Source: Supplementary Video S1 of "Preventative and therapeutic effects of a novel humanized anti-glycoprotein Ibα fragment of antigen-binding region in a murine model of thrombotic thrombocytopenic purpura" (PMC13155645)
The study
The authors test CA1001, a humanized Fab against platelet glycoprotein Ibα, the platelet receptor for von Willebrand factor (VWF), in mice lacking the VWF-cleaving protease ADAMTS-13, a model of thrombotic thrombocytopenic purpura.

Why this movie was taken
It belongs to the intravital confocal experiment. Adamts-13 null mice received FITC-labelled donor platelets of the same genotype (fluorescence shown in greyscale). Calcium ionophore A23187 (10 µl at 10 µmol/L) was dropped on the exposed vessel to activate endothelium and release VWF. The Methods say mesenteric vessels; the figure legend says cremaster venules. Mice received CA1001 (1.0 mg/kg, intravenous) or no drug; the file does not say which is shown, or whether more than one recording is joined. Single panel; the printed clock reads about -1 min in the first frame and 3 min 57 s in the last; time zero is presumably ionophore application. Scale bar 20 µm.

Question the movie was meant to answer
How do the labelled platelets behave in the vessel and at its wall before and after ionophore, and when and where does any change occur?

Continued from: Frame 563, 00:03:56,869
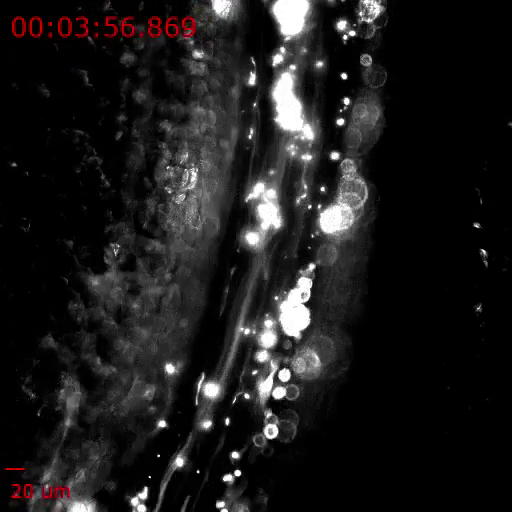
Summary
Stimulated endothelium can release VWF, which captures passing platelets through glycoprotein Ibα. Without ADAMTS-13, VWF strings should persist and keep recruiting platelets. From -61 to about -1 s, labelled platelets streamed past without building up, apart from two small bodies held for about 12 s at the walls. Bright bodies appeared at the wall at 0-0.9 s, and large clumps lay over the vessel by 15 s. Aggregates then slid, merged, stretched, split and left. A 130 µm arch formed by about 29 s and was lost by 32 s. A beaded strand seemed to bridge the lumen at 43 s but had parted by 43.8 s, and an embolus about 300 µm long in view, arriving and leaving within 1.6 s, passed at 55.8 s. It marks a change of phase: saturated aggregates covered about 10% of the vessel on average from 15 s until then, and only 4-5% afterwards, to 237 s. Some later aggregates, however, held their place for 5-14 s. No lasting occlusion followed, and wavy strands became clearest after 158 s. The simplest reading is recurrent VWF capture limited by embolization.

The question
The movie answers partly. Platelets flow freely before time zero (-60.6 s), then accumulate along both walls within about 1 s and over the lumen by 5-15 s. Wall-associated masses and chains recur (42.969 and 94.722 s), and on one bare-side stretch two aggregates persist for 13-14 s between about 207 and 223 s. Most large aggregates leave within seconds, and the vessel never stays closed. Which clumps sit on the wall is uncertain because focus drifts from time zero, but the tissue pattern is continuous across it, so a join there is unlikely. VWF is unlabelled, so its role is inferred. The paper's other recording, equally unlabelled for treatment, shows long strands and small bodies after time zero but few large masses: saturated area is typically 0.04% of its vessel, apart from two brief episodes. In engineered vessels, blocking glycoprotein Ibα likewise leaves VWF strands with few platelets (PMC4522708). The contrast would suit no drug here and CA1001 there, but one vessel each, with different optics and no label, cannot prove it.

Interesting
1. Bare-side masses repeatedly creep at about 15-20 µm/s, then jump or speed up and leave within seconds (72-76 and 107-115 s); an arriving one was slowed again at 164-166 s. Drag may outgrow attachment strength, making this vessel a source of emboli; in simulations, growing VWF–platelet aggregates lift off the wall and the cycle repeats (PMC12687593). Fairly sure of the motion, less of the cause, since several large aggregates also held for 5-14 s. Test: track aggregate size against dwell time at measured flow rates, in a fixed focal plane.

2. Flexible strands carry small clumps, bend, and sometimes appear as short curled pieces (236.869 s). They could be platelet-decorated VWF strings that break and recoil, though stretched platelet membrane or wall fibres remain possible. Similar strands occur in the other recording with few aggregates, so strands and large aggregates may be separable. Fairly sure they are flexible, moderately that they contain VWF. Test: labelled anti-VWF antibody, a separate platelet membrane dye, then infused ADAMTS-13.

3. Build-up begins within a second of time zero, and the load more than halves after the giant embolus at 55.8 s. Endothelial exocytosis may be fast, but the printed zero may not be the moment the drop landed, and ionophore reaching the blood could also activate platelets directly. The later fall may reflect used-up VWF, fewer circulating platelets or the clearing itself. Low certainty about causes. Test: vehicle drops, VWF-deficient mice, simultaneous endothelial and platelet calcium imaging, and platelet counts over time.

